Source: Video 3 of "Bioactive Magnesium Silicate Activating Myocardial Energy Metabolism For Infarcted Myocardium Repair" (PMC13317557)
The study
The authors mix magnesium silicate nanoparticles of three shapes into a gelatin methacryloyl (GelMA) hydrogel ink, 3D-print it with heart muscle cells into cardiac patches, and test how particle shape and dose affect the cells and, later, injured hearts.

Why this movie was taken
It is part of the in vitro functional check of the patches on day 4 of culture. The cells are cardiomyocytes isolated from 1-3-day-old Sprague-Dawley rats. The view appears to be transmitted-light microscopy with no fluorescent marker; the pink-red tint is not described as a reporter. The dark cross in each panel is printed, cell-laden gel; the bright areas are the openings between filaments (designed filament spacing 1.2 mm). Seven labelled panels: top, GelMA alone; middle row, 2% particles (relative to GelMA mass); bottom row, 4%. Columns left to right: IR (irregular particles), NS (nanospheres), NT (nanotubes). No clock or scale bar is visible; frame interval and playback speed are not stated. A separate day 7 movie covers the same seven groups; the day here comes from the file caption.

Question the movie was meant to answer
What movement, if any, do the patches show at this stage, and does it differ between the seven inks?

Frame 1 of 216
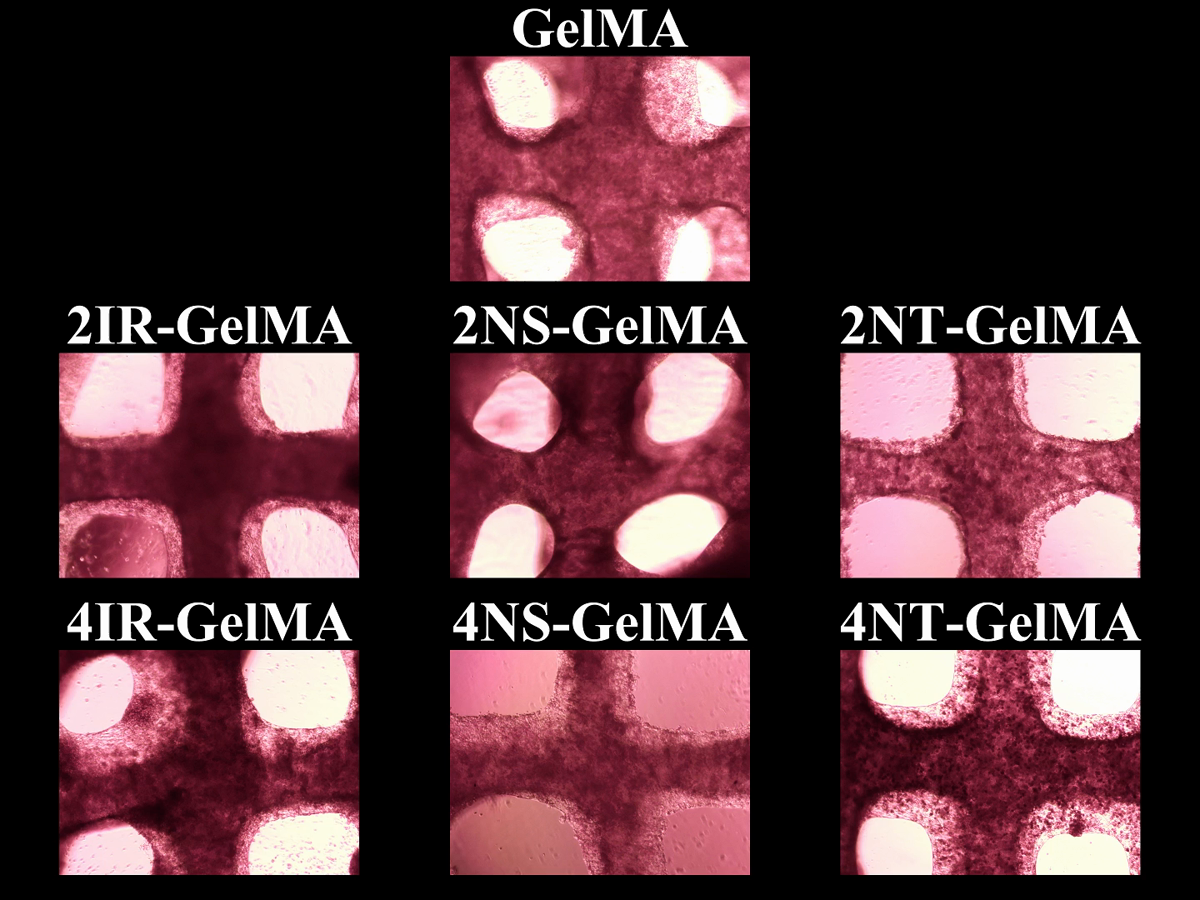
Neonatal rat cardiomyocytes sit inside a printed gelatin mesh, and the question is whether, four days after printing, they have rebuilt enough contractile machinery and mutual contact to move it. Such cells can fire spontaneously: depolarisation admits calcium, which releases more from the sarcoplasmic reticulum and shortens the sarcomeres. Neighbours joined by gap junctions can then beat together, and cells gripping the gelatin through integrins can tug on the filament. GelMA supplies adhesion sites, but its mesh also resists spreading and keeps cells apart. The magnesium silicate particles could alter gel mechanics or release magnesium and silicate ions, so shape and dose may change this coupling.

At this moment all seven constructs retain intact filament crossings. Their granular texture fits densely embedded cells, most readable in the thinner margins beside the openings; 4NT-GelMA has especially distinct dark specks there, possibly cells, clumps or particle aggregates. Gel thickness and particles also block light, so darkness cannot rank cell number. Openings are rounder in GelMA and 2NS-GelMA and squarer in 2NT-GelMA and 4NS-GelMA, probably reflecting ink spreading, although cell-driven compaction could contribute. One frame cannot show beating; repeated, returning displacement of the filament margins or of texture within them would.

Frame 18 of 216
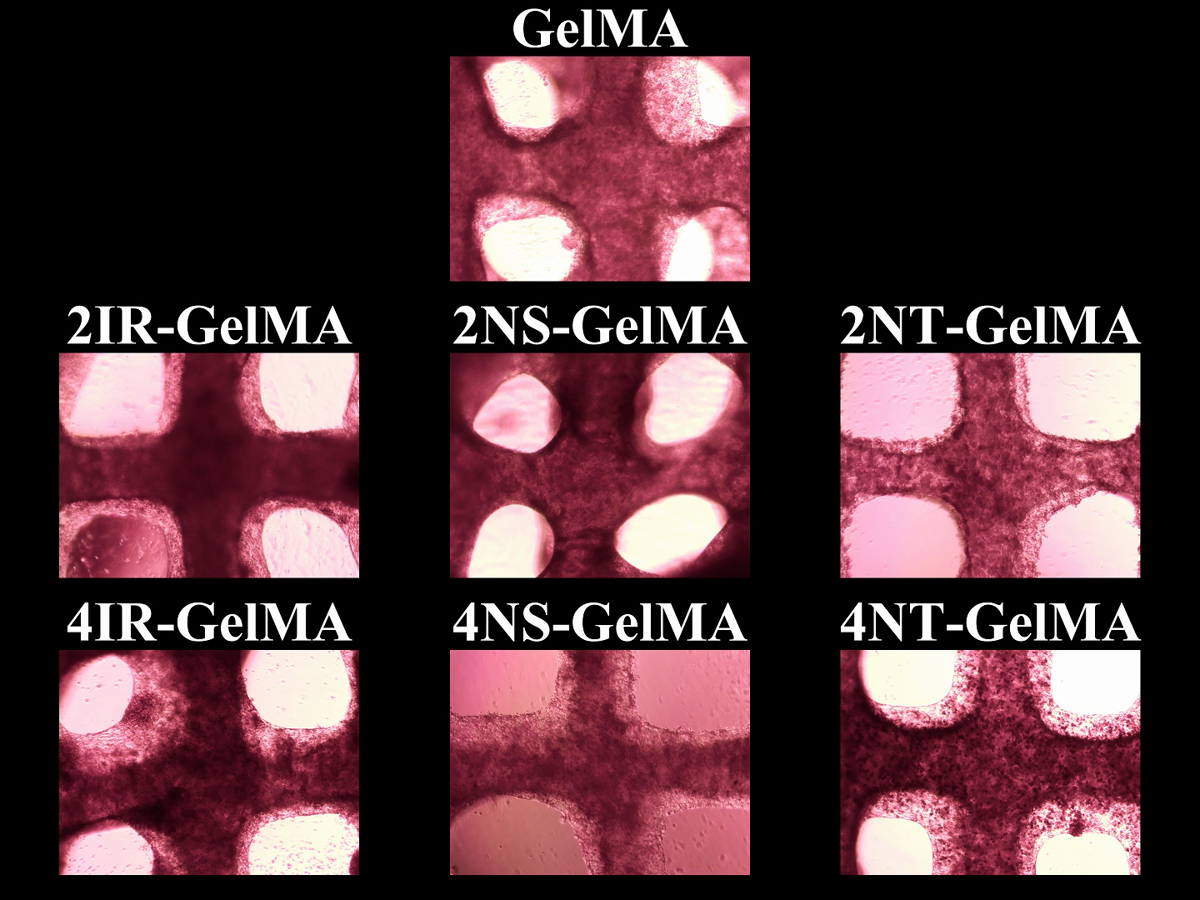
The cardiomyocytes are already moving their gel, most clearly in 2NS-GelMA. By frame 7 its opening edges and the mottled gel between them have shifted together toward one pair of openings, by about 1% of the distance between openings. They return by frame 14 and begin to shift again at frame 18. Smaller out-and-back shifts occur in 4NT-GelMA, 2NT-GelMA and 4NS-GelMA, each on its own schedule, and fainter ones in GelMA alone.

A brief shift followed by recoil is what a twitch should produce: calcium enters, sarcomeres shorten, adhesions pull on the gelatin, and the stretched gel springs back as calcium is cleared. For a whole crossing to shift, many cells must shorten nearly together, so some coupling has probably formed by day 4. In 4NS-GelMA the specks within the openings stay still while the gel moves, which argues against stage vibration in that patch. New pictures arrive only every three or four frames, so the shape of a twitch is poorly sampled, and one cycle does not yet prove a rhythm.

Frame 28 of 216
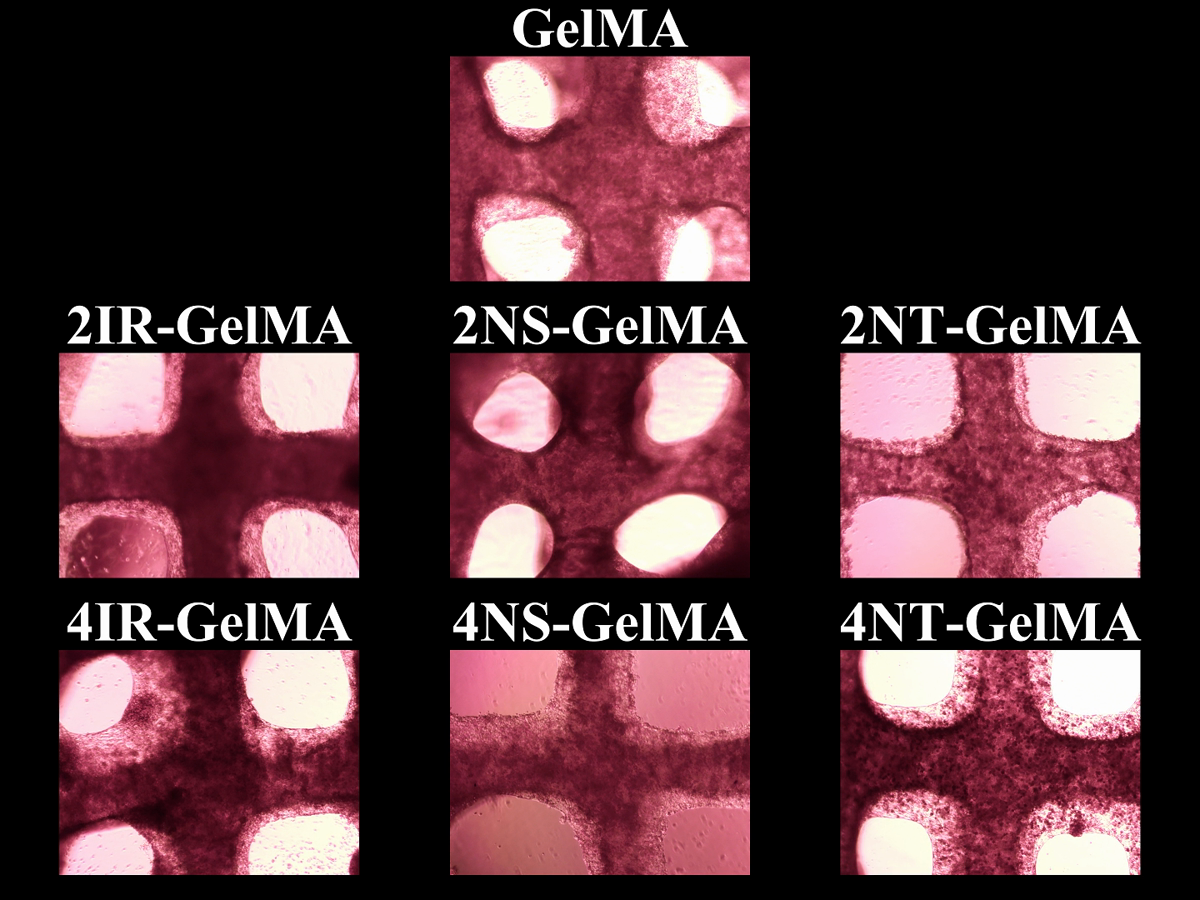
The cardiomyocytes in 2NS-GelMA pull their crossing a second time. Its edges and inner texture are displaced again around frame 21 and have relaxed by frame 25, about 14 frames after the first pull and in the same direction. 4NS-GelMA also shifts near frame 21 and returns, while its opening specks stay put. The speckled gel of 4NT-GelMA moves to and fro more quickly, and GelMA alone gives a much smaller shift.

The repeat makes spontaneous beating more likely than a chance tilt. Cells that discharge on their own, through pacemaker currents and cyclic calcium release, would return to the same state at similar intervals. Because the patches do not move in step, they do not share one shake of the stage.

4IR-GelMA behaves differently: its gel makes one slower excursion, greatest around frame 25 and smaller by the end of the stretch. It lasts longer than the twitches elsewhere, so it could be a slow local pull or a passive settling.

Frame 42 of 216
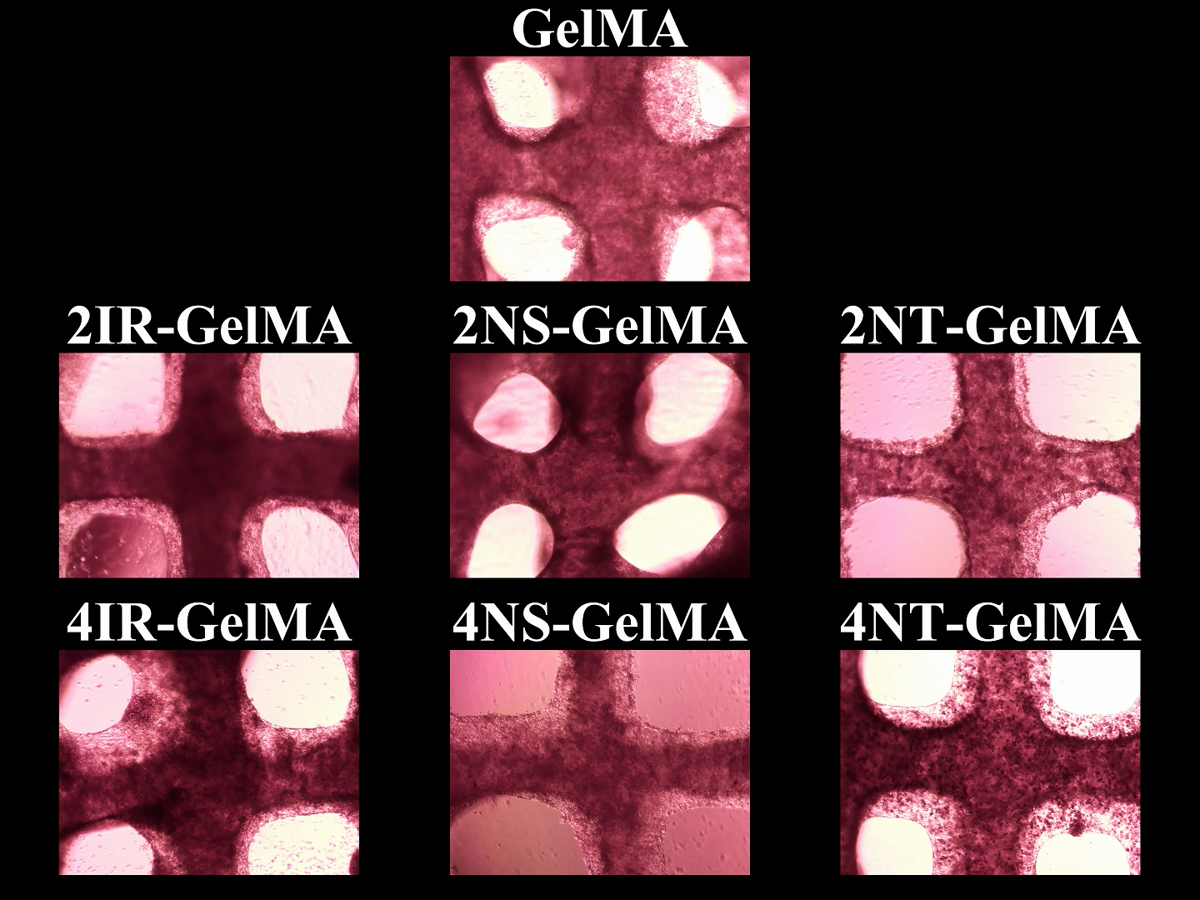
The cardiomyocytes in 2NS-GelMA contract a third time, near frame 31, and the gel rests again by frame 38. Both opening margins and the mottled gel between them travel together, so the crossing is carried as a sheet with little visible bunching. The force may be generated along the arms or beyond this field and passed through the elastic gelatin.

Other patches keep their own pace. 4NS-GelMA shifts near frame 35, the gel of GelMA alone near frames 31 and 42, and 2IR-GelMA pulls early in the stretch and then less clearly. In 2NT-GelMA and 4NT-GelMA the gel alternates with nearly every new picture, suggesting faster beating, although this sampling could misrepresent the true rate.

GelMA alone moves several times less than 2NS-GelMA but does move, so particles are not required for beating at day 4. Its smaller shift could mean fewer coupled cells, weaker force or a stiffer, more firmly held crossing.

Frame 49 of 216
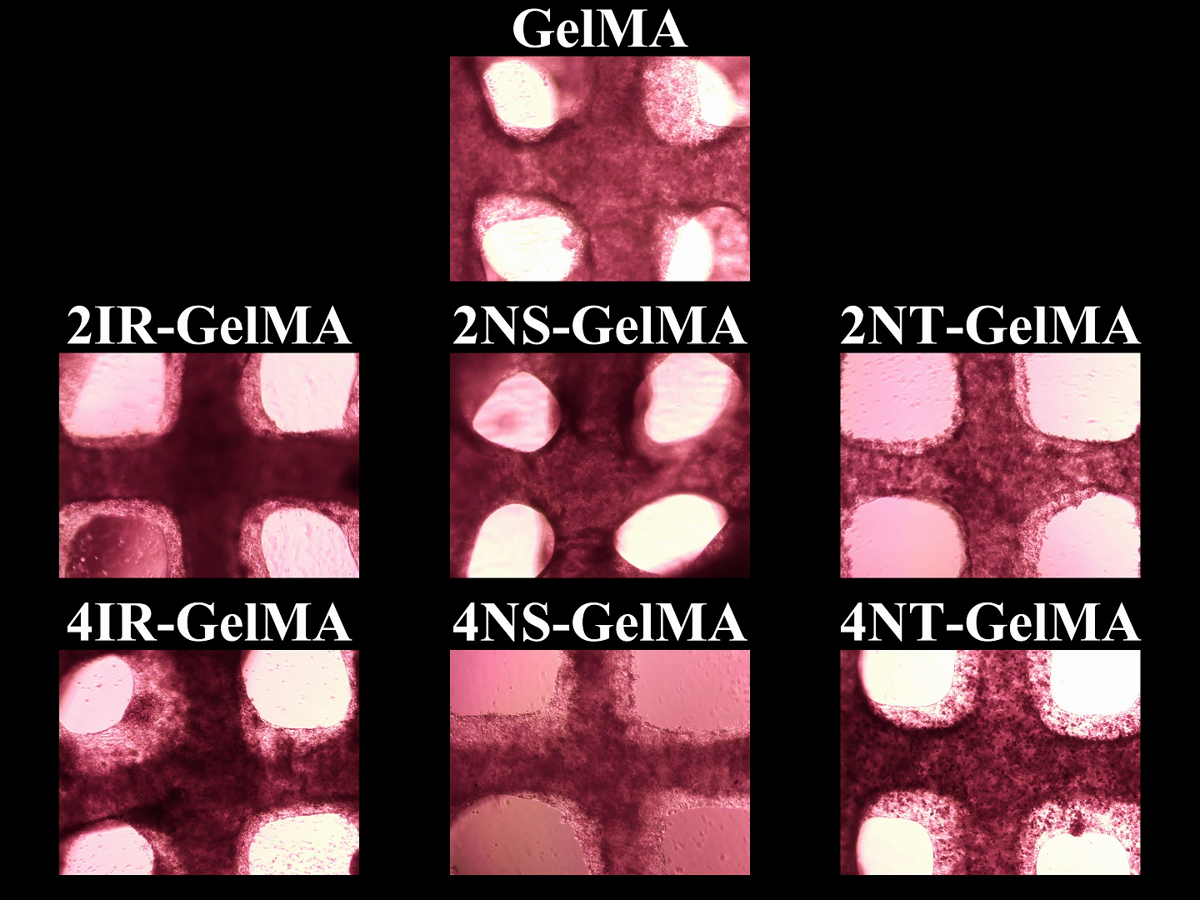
The cardiomyocytes in 2NS-GelMA complete another twitch within this short stretch: the crossing is displaced around frames 45–48 and has recoiled at frame 49. It moves in the same direction as before, as expected if the same coupled cells pull each time. 4NS-GelMA reaches its displaced position at frame 49, while its opening specks stay still.

2NT-GelMA and 4NT-GelMA also move to and fro. In 2NT-GelMA the specks in the openings follow with the same timing but by only about a third of the distance, so they are probably tugged through a thin film or the surrounding fluid.

The two irregular-particle patches move little here: 2IR-GelMA shows only small shifts and 4IR-GelMA almost none. A weak stretch may reflect small twitches, or brief ones falling between the sparse pictures, so it does not show that irregular particles suppress beating.

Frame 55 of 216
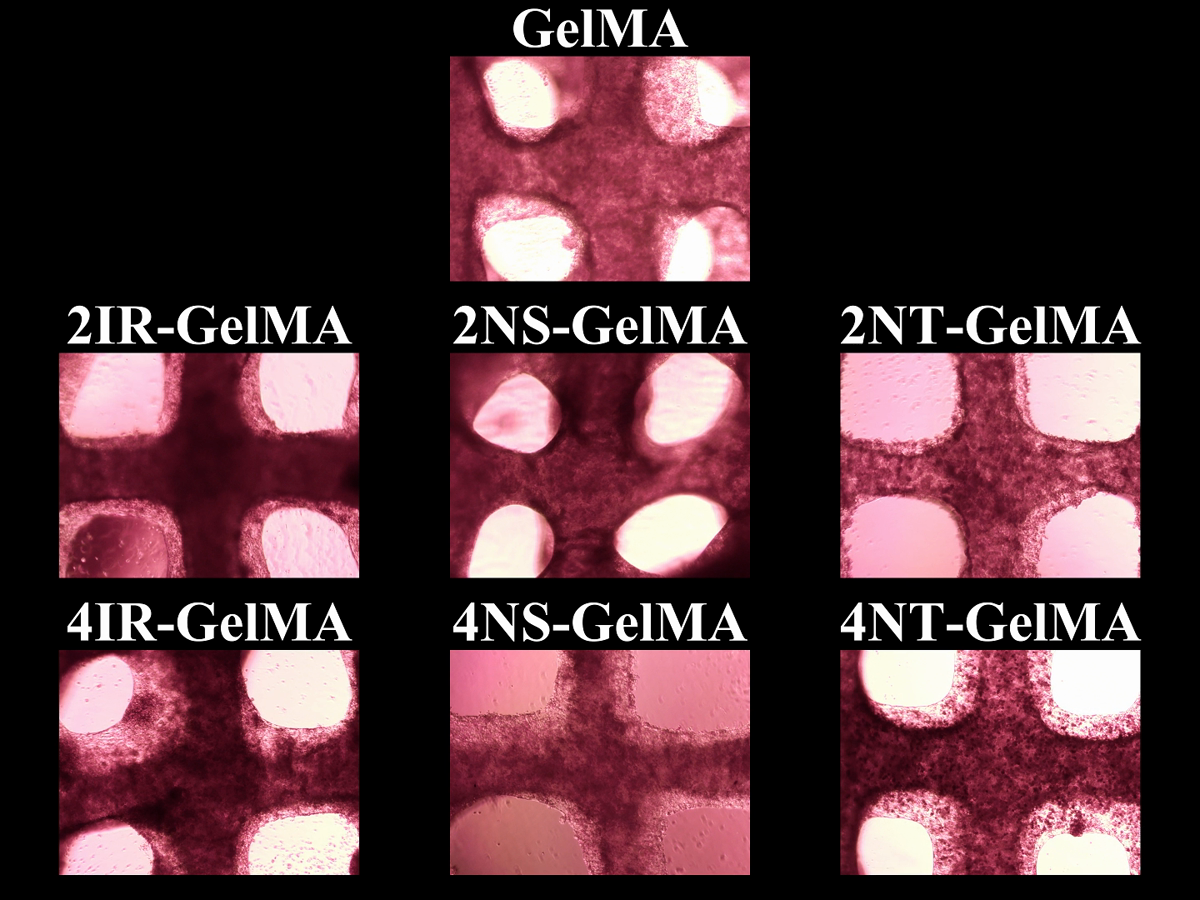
The cardiomyocytes in 2NS-GelMA pass through relaxation and start the next pull. The crossing lies at rest at frame 52 and is shifting again at frame 55, about ten frames after the previous peak. During the rest, calcium has presumably been returned to the sarcoplasmic reticulum and the gelatin has recovered its shape, so the next discharge starts from nearly the same position.

4NS-GelMA recoils over the same frames, while GelMA alone makes a small shift at frame 52 and is back by 55. 4NT-GelMA and 2NT-GelMA reach a displaced position at frame 55. The patches therefore differ in phase, as separate recordings with their own pacemakers would. The two irregular-particle patches again move little.

The near-complete return also shows that the 2NS-GelMA gel is deformed elastically and is not measurably compacted by each beat.

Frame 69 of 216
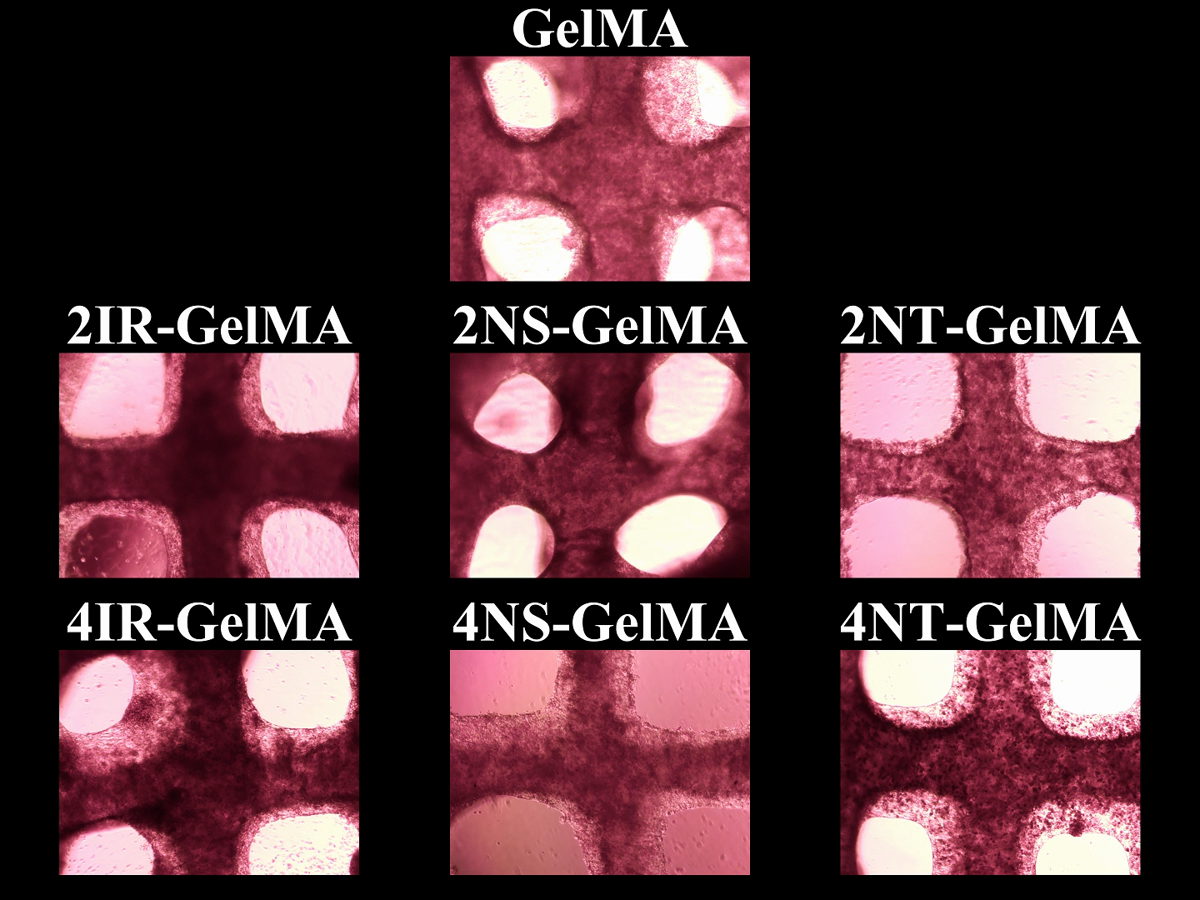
The cardiomyocytes in 2NS-GelMA finish one twitch and begin another: the crossing is displaced at frames 55–61, rests at 62–68 and is pulled again at frame 69. The pulls so far are spaced about 12 frames apart, close to a steady rhythm within this sampling. Regular recurrence supports cells paced by spontaneous discharge over a patch rocking at random.

4NS-GelMA pulls near frame 62, and 2IR-GelMA, almost still in the two stretches before, also shifts near 62 and returns. 4IR-GelMA moves slightly at the same time. 4NT-GelMA and 2NT-GelMA continue their faster alternation, while GelMA alone shows only a faint shift here.

Neonatal rat cardiomyocytes in ordinary culture have been reported to beat about 129 times a minute (PMC3440323). The patches could fit such rates if the movie plays near real time, but playback speed is not stated, so the spacing in frames cannot be turned into beats per minute.

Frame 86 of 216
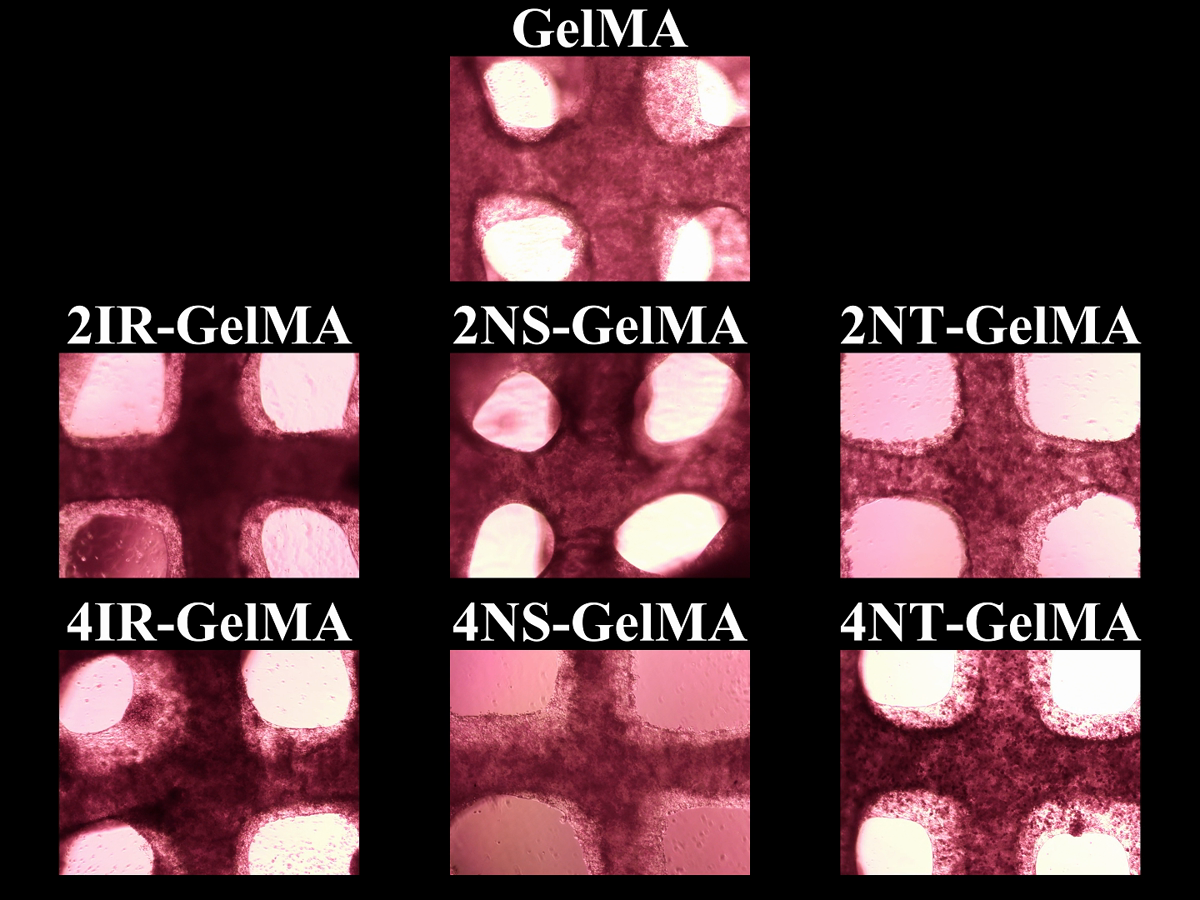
The cardiomyocytes in 2NS-GelMA relax from one pull, rest near frame 76 and pull again at frame 83. Both opening edges and the gel between them move with little change in the distance separating them, so the visible crossing mainly translates.

The specks of 4NT-GelMA give a particularly clean readout. They move together along one arm near frame 73, again around 79–85, and return each time. The shift is only about a third as large as in 2NS-GelMA but highly repeatable, as expected if a well-coupled group tugs on a stiff or tightly held gel. 2IR-GelMA also pulls near frames 73 and 83, most readably in its rims, and 4NS-GelMA near 76. GelMA alone makes a small shift at 76.

Beating is therefore not confined to one particle shape. How far a crossing moves need not rank force, because gel stiffness, anchorage and the place where cells pull all change the distance.

